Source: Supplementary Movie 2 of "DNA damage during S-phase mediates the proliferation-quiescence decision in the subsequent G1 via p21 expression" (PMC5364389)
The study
The authors tag the CDK inhibitor p21 at its own gene in non-transformed human hTert-RPE1 cells, film single living cells through their cell cycles, and ask how p21 behaves in dividing cells that receive no external DNA-damaging agent.

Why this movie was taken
It is the solvent control (DMSO, added at time zero) for a companion movie in which cells receive 5 µM Nutlin-3, a drug that stabilises p53. The cells are an asynchronous population. Red is mRuby-PCNA, a nuclear replication protein tagged at one allele; its texture is used to tell cell cycle phase, with bright foci in S-phase. Green is p21-GFP, tagged at both alleles; overlap of the two looks yellow or orange. One field, single panel, spinning disk confocal, 20X objective, one frame every 10 min for about 30 h; the clock is printed at top right (last frame 29:50; unreadable in the first frame). No scale bar is shown.

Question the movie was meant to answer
Without Nutlin-3, do the cells keep cycling, and how does the p21-GFP signal in individual nuclei behave over time?

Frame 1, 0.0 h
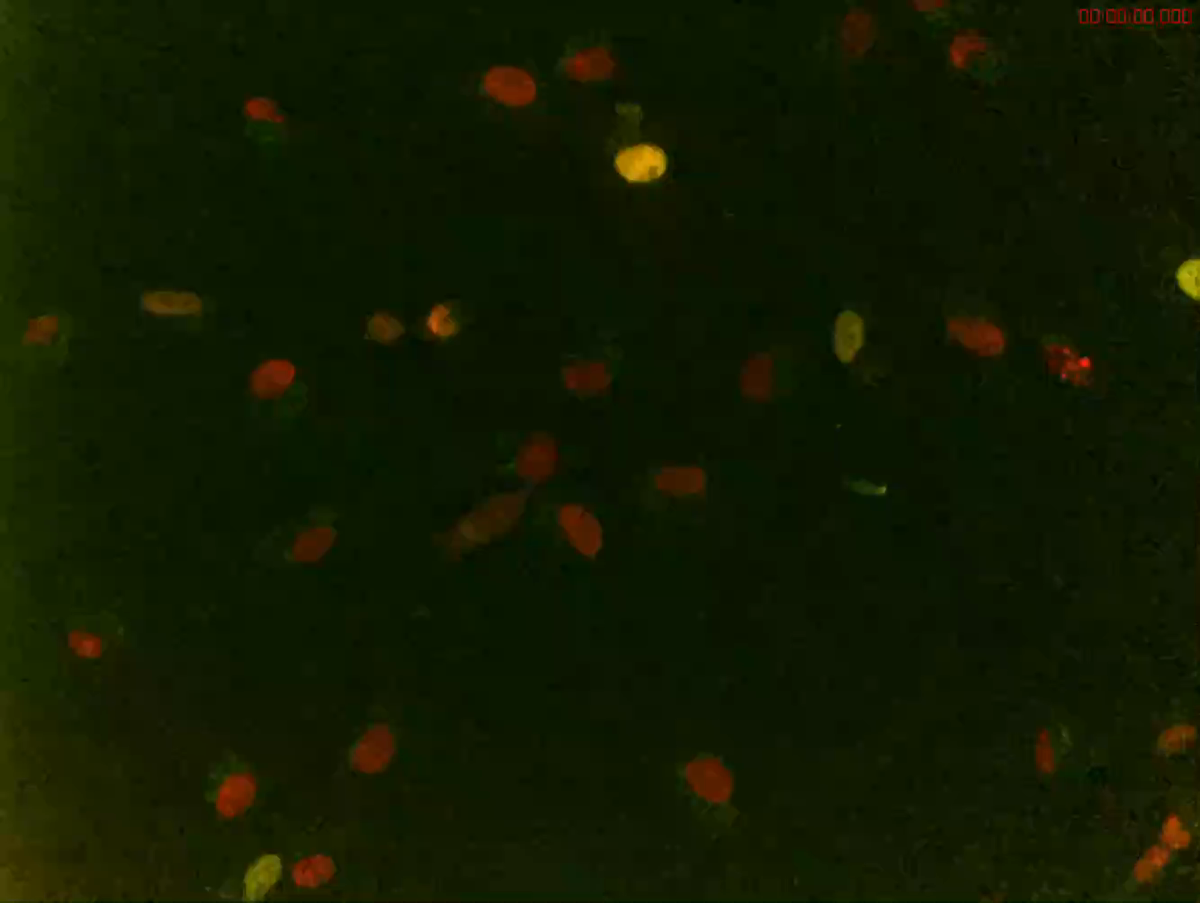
These RPE1 cells each carry their own p21 gauge. p21 binds and inhibits cyclin-CDK complexes, so enough of it in G1 holds a cell back from S-phase. p53 drives its transcription, and other work shows that CRL4-Cdt2, acting on PCNA-bound p21, and SCF-Skp2 help destroy it once replication starts. PCNA, the sliding clamp of the replication machinery, is spread through the nucleus in G1 and G2 and gathers into foci where DNA is being copied. Because DMSO should leave p53 alone, the movie asks what p21 does when cells are left to cycle by themselves.

The population is already split at the start. Most nuclei contain PCNA with little or no p21-GFP, while a minority, scattered among them, hold clear nuclear p21. Two such nuclei have strong p21 relative to PCNA. They could be paused in G1 or G0, or be G2 cells that have remade p21; smooth PCNA in one frame cannot separate these. Nearby, a p21-low nucleus has a few large, bright PCNA foci, so it is probably in late S-phase. Since DMSO has only just been added, this variation must predate it, perhaps reflecting spontaneous damage or stress inherited from the previous cycle. The faint haze beside many nuclei may be autofluorescence rather than cytoplasmic p21.

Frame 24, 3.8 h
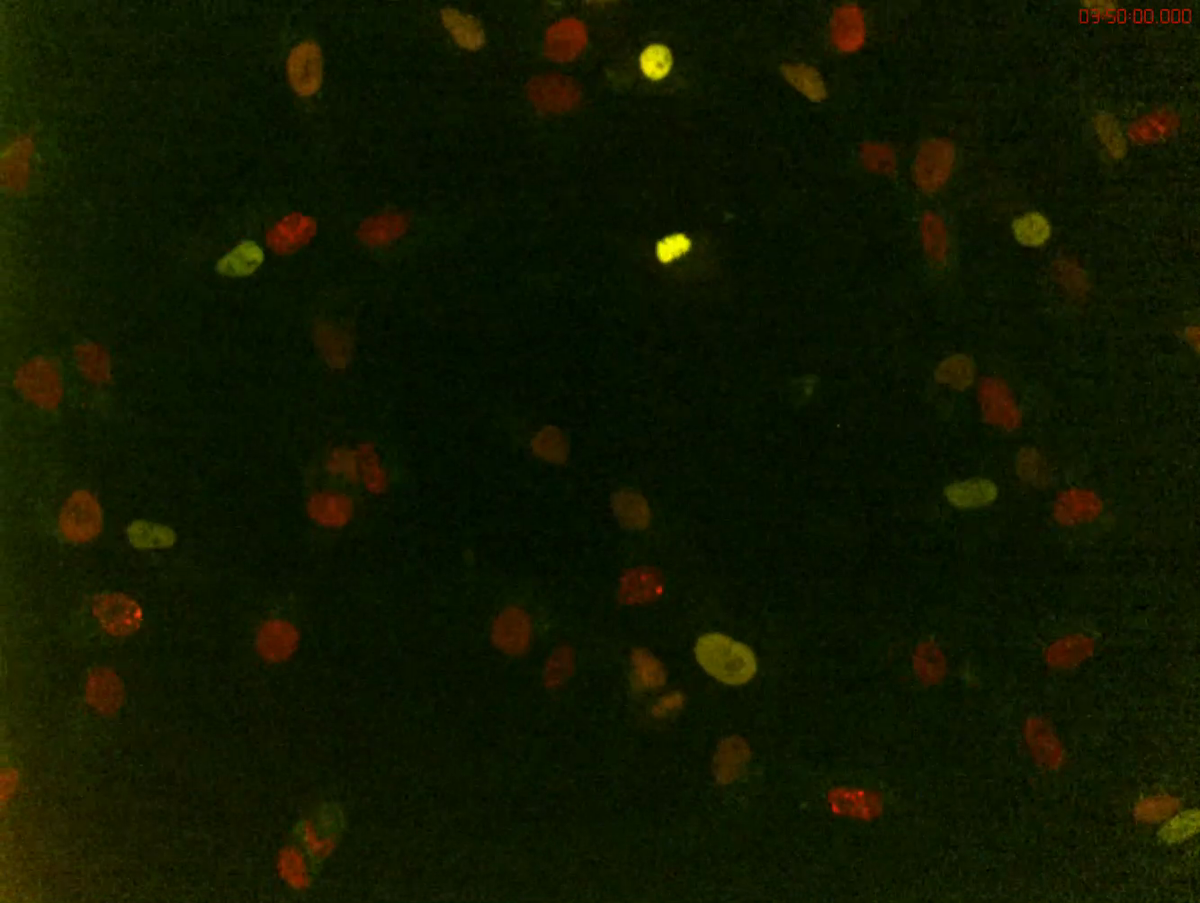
The cells keep cycling in DMSO, and high p21 does not rule out division. The p21-bright cell near the top of the field divides by 1.3 h: two compact nuclei lie in an elongated cell, with reporter still diffuse in the cytoplasm after nuclear envelope breakdown. A second p21-positive cell, at the edge, swells into a diffuse mitotic shape by 2.5 h and is replaced by two positive nuclei. Both mothers were therefore probably in G2.

The bright daughters remain p21-high, and their p21 nearly doubles from 1.7 to 3.8 h while PCNA rises less, so new synthesis is likely. Another probable sister pair gains p21 together from 0.7 to 2.5 h, suggesting an inherited p53-activating signal, whereas pairs born around 2.2 h stay weaker.

One moderately p21-positive nucleus at upper right does the opposite. Its p21 fades from about 2 h to near background by 3.5 h while a clear, smooth PCNA nucleus remains. That is what p21 destruction at S-phase entry should look like, although early replication foci are too fine to confirm it here. PCNA foci elsewhere come and go in p21-low nuclei. Division adds nuclei, as does migration into the field.

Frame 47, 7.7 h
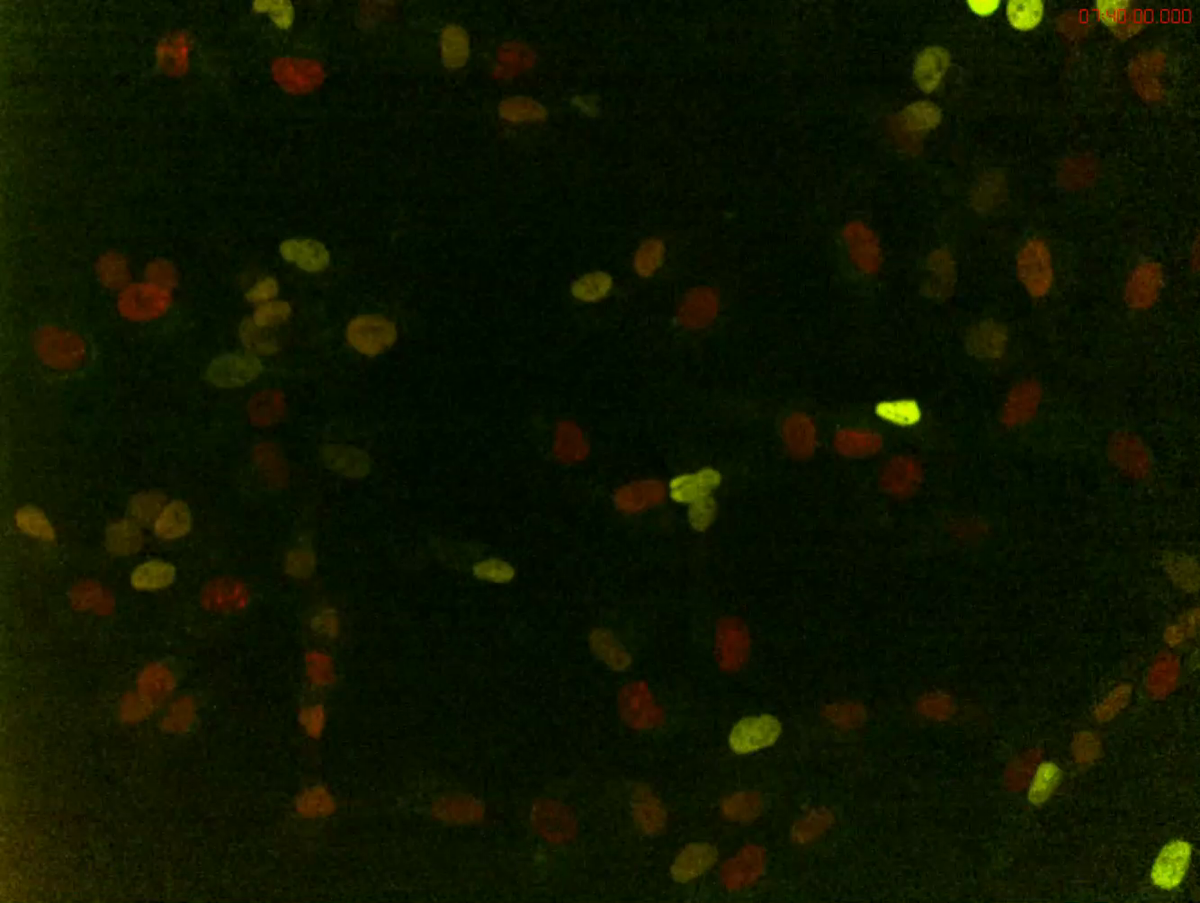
A third p21-positive mother now divides, so p21 can pass through mitosis without dropping to background. Her large nucleus shows no PCNA foci from 3.8 to 5.2 h, probably G2. By 5.7 h the envelope has broken down and both reporters fill the cell, diluting p21-GFP without needing its destruction. By 6.3 h two compact daughters have recovered nuclear p21, and both stay positive as they separate, reinforcing inheritance of p21, its inducing signal, or both.

The brightest earlier daughters show no S-phase foci. The one that can be followed throughout reaches its highest p21 near 5 h and then eases down, so it is held in G1 without still accumulating p21; six hours is too short to call that arrest. Elsewhere, a p21-low mother divides between 6.3 and 7.0 h into p21-low daughters, and other p21-low nuclei gain and then lose PCNA foci as they replicate. One moderately p21-positive nucleus at left loses about two thirds of its p21 between 6.2 and 7.7 h; S-phase entry is possible, but it shows no clear foci and may be leaving focus.

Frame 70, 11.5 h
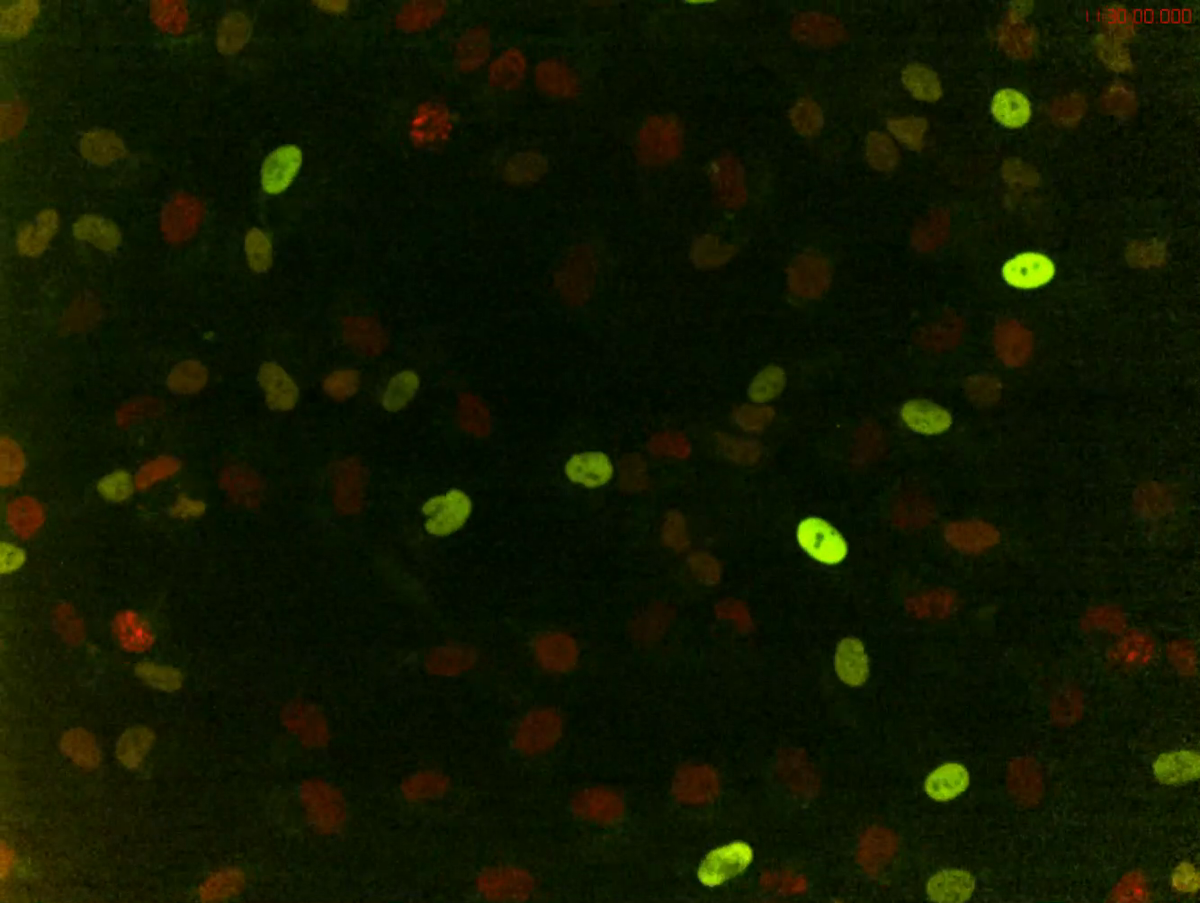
The two behaviours run side by side: p21-low cells replicate and divide, while the p21-brightest cells stay without visible replication or division. Two neighbouring p21-low nuclei gain PCNA foci by 9.0 h, which become large and bright at 9.7 h and are gone by 10.2 h, the expected passage from late S-phase into G2 as clamps disperse after the last DNA is copied.

The nucleus whose p21 had faded by 3.5 h explains what that loss meant. It stays p21-empty, develops bright late-S foci from 8.8 h and is smooth by about 9.8 h. p21 destruction therefore marked its entry into an S-phase of roughly six hours.

Two cells with little to moderate p21 and smooth PCNA, probably in G2, lose their envelopes by 10.2 h, and each leaves two compact daughters by 10.8 h. The pair nearer the top looks richer in p21 relative to PCNA than their mother, perhaps through early G1 synthesis.

The brightest cells migrate in from the top edge, so their arrival does not show new p21 induction. They keep p21 without PCNA foci, consistent with prolonged G1. A daughter of the first division dims while broadening, so spreading may explain part of its decline.

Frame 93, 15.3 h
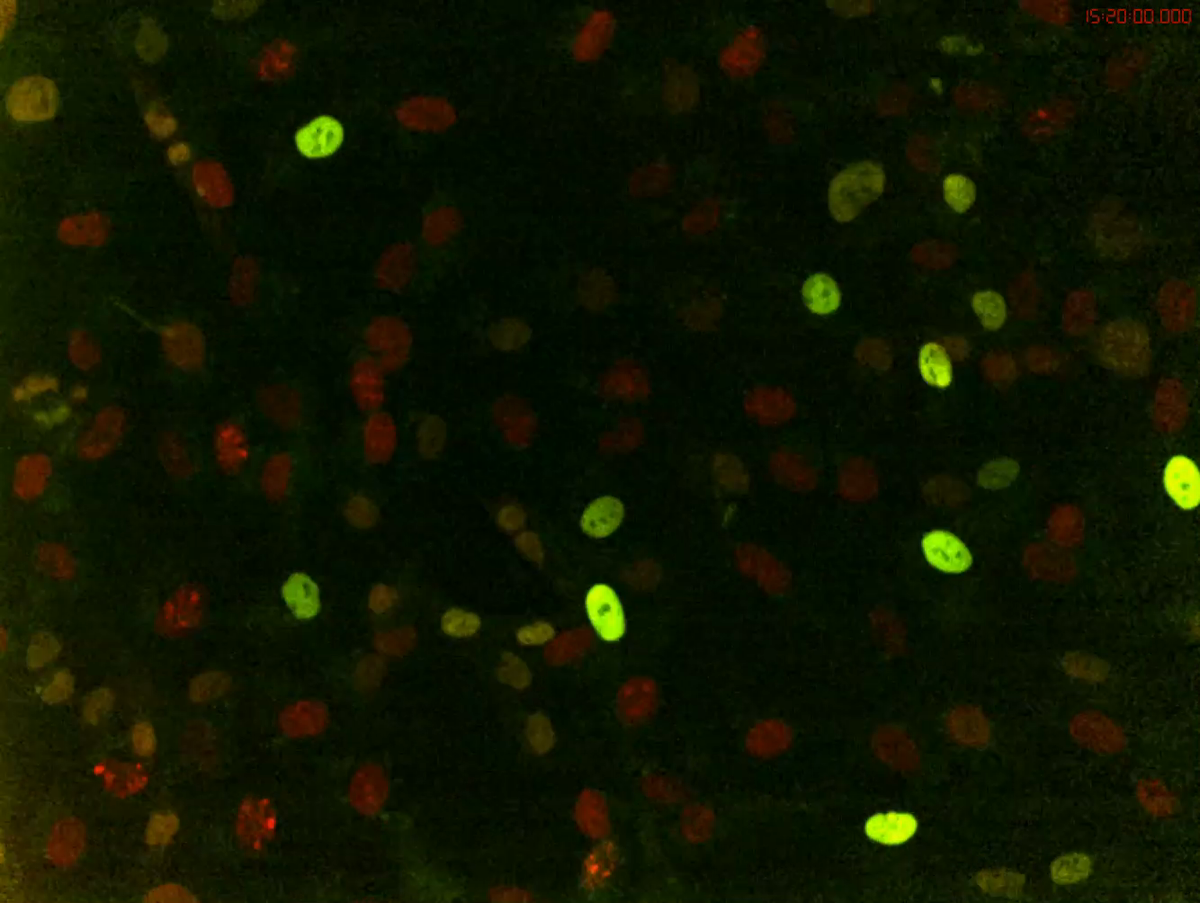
Cells now leave the p21-positive state in two ways, by entering S-phase and by dividing, while others stay in it. Two moderately p21-positive nuclei at upper left lose the reporter by 12.3 and 12.8 h. In the first, p21 drops by about two thirds in one frame interval after a slow decline, yet PCNA stays in place. The notched nucleus, a daughter of the third p21-positive mother, fades from 12.2 h and has lost its p21 by 15.2 h, leaving a dim PCNA nucleus at the same site. This fits destruction at S-phase entry better than loss from focus. Some of its apparent PCNA loss may be reporter overlap between channels, because p21-bright nuclei always look PCNA-bright.

At upper right, a p21-positive cell with smooth PCNA breaks down its envelope by 14.2 h and leaves two compact, p21-bright nuclei by 14.8 h. Left of centre a p21-low mother divides at 12.0 h. Her probable daughters stay p21-low until about 13.8 h and then gain p21 together to 15.3 h, so synthesis begins about two hours after mitosis. Another cell nearby divides at 14.0–14.7 h.

The brightest cell of the centre keeps intense p21 without replicating or dividing.

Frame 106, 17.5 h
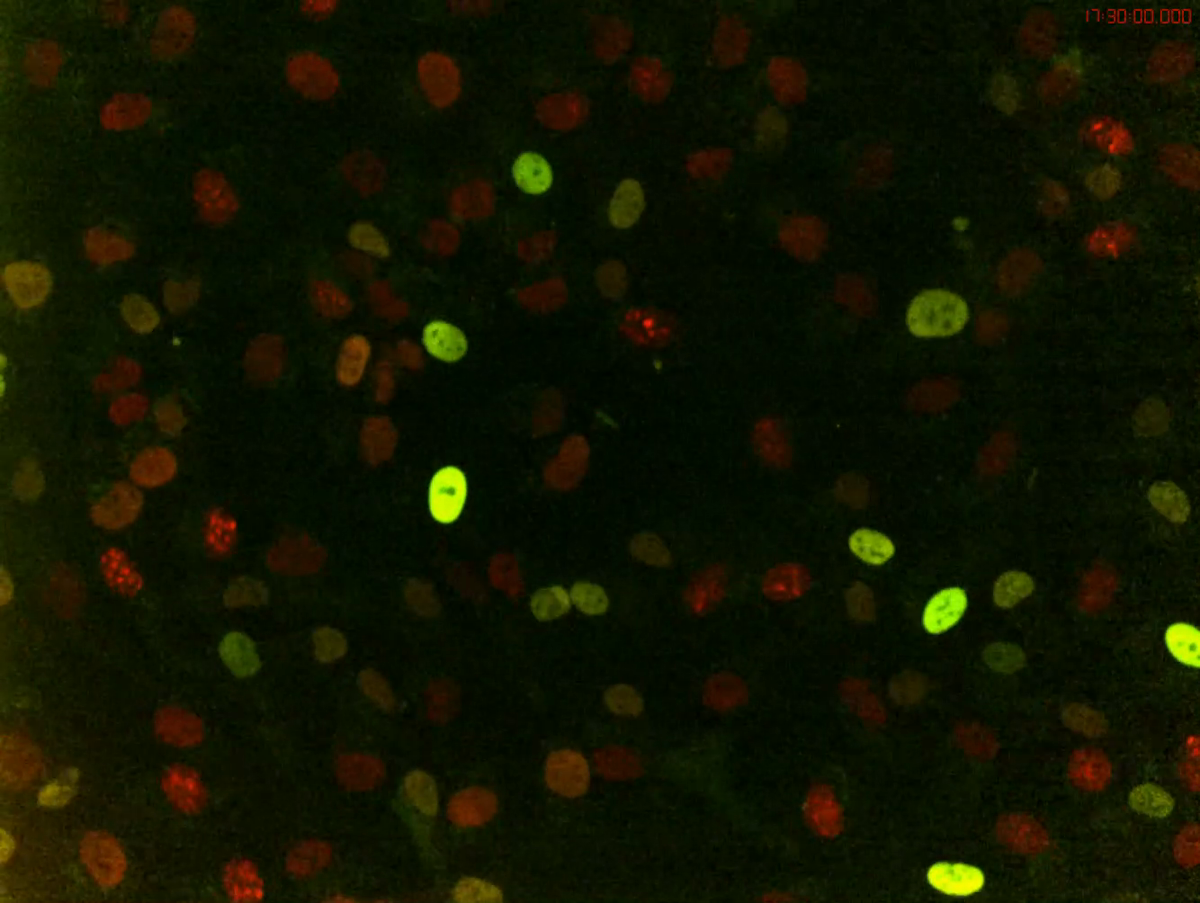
A strongly p21-positive cell at upper left destroys its p21 and probably enters S-phase. Its p21 declines for about two hours and then falls from bright to background between 16.5 and 16.8 h, while a dim, smooth PCNA nucleus of similar size stays in the same place. The cell neither divides nor leaves focus, so rapid proteolysis is the best reading, and high p21 in G1 is reversible.

Replication continues in p21-low cells. Near the centre, one nucleus shows bright PCNA foci at 16.8 h, fewer at 17.2 h and almost none at 17.5 h, so its clamps are unloading as it passes into G2. A second lags slightly, with foci sharpening into a few large spots, a late-S pattern. Neither gains p21.

The compact sister pair stops accumulating p21: the signal levels off in both while PCNA slips a little, so synthesis and loss are about balanced. The unusually large nucleus at upper right brightens without foci. PCNA rises with p21, so focus may contribute; its size suggests G2 or extra DNA content. The centre's brightest cell stays p21-high and undivided.

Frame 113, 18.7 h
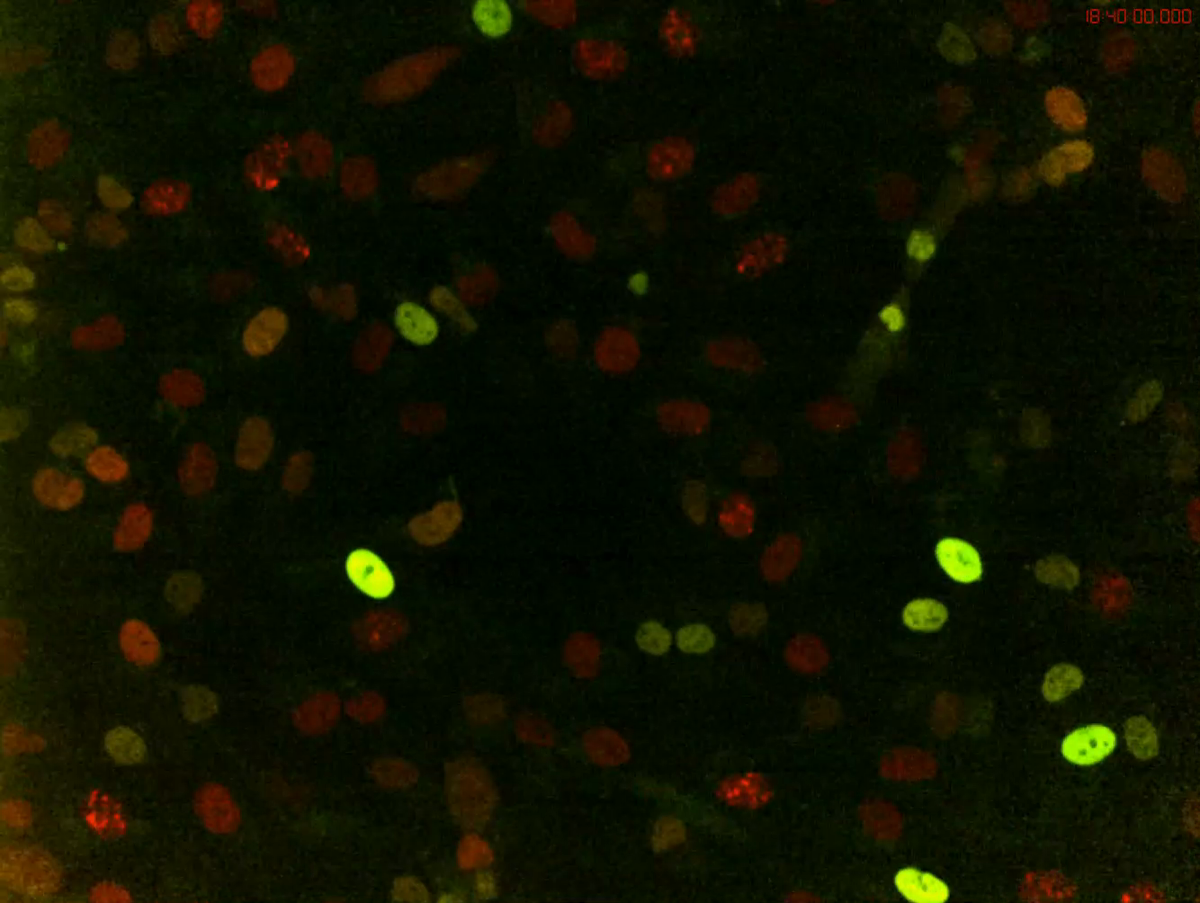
The unusually large p21-positive cell at upper right enters mitosis, so its p21 did not stop it dividing. It was most likely in G2, although extra DNA content remains possible. Its nucleus becomes irregular by 17.8 h, and by 18.0 h both reporters fill the cell, showing that the envelope has broken down. The cell is spindle-shaped at 18.3 h, splits into two bodies by 18.5 h and leaves two small, p21-bright nuclei at 18.7 h. Rapid re-import into compact nuclei can explain this brightness without new synthesis.

Two other p21-positive cells lose p21 instead. A daughter of the first division, p21-high since about 1.3 h and slowly declining for over ten hours, drops to background at 18.5 h at lower left, leaving a faint PCNA nucleus; its G1 would have lasted about 17 h. A moderately positive nucleus near the top does the same at 18.5 h with PCNA still present. Both probably enter S-phase.

Near the top, two p21-low cells show diffuse, elongated reporter at 18.7 h, probably in mitosis. The lagging S-phase nucleus near the centre loses its foci by 17.8 h, consistent with G2. The brightest cells and the compact pair stay p21-positive.

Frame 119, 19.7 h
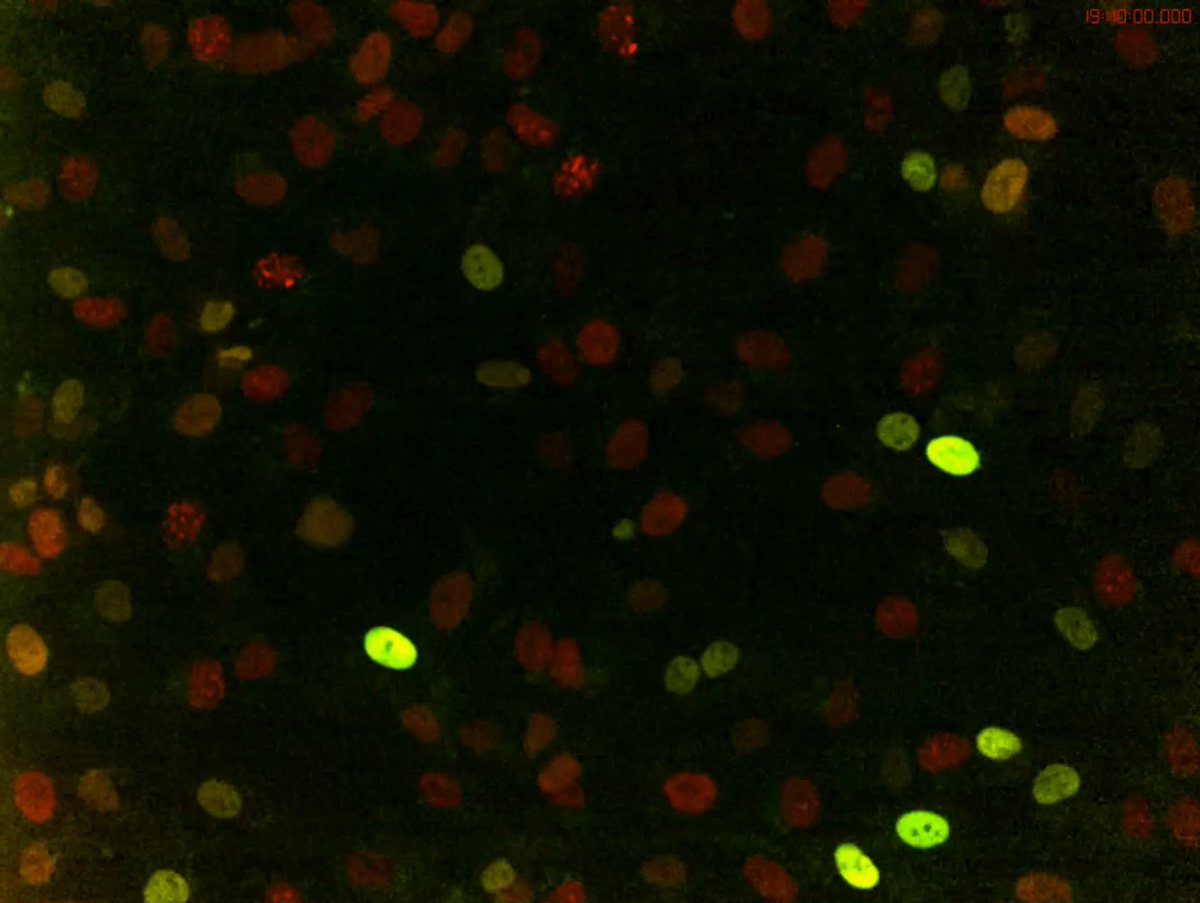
The large cell's two daughters keep their p21 after nuclear import. They move apart, round up and reopen dark nucleoli, and their modest dimming fits dilution as the nuclei expand. The p21 their mother carried, or a signal she passed on, therefore reaches both.

Two moderately p21-positive cells now enter mitosis as well. Left of the upper centre, one fills with diffuse reporter at 19.2 h and leaves two compact nuclei by 19.7 h. Below it, a notched p21-positive nucleus gives way to whole-cell signal at 19.5 h, and the cell rounds by 19.7 h. Moderate p21 is thus compatible with mitotic entry.

The p21-low mitotic cells near the top give way to small p21-low nuclei, and another near the bottom divides by 19.0 h. One replicating nucleus reduces its PCNA foci to a few large spots, then to smooth signal by 19.3 h, so it passes into G2.

The brightest cells still show neither foci nor mitosis; one folds its nucleus while migrating, without dividing.

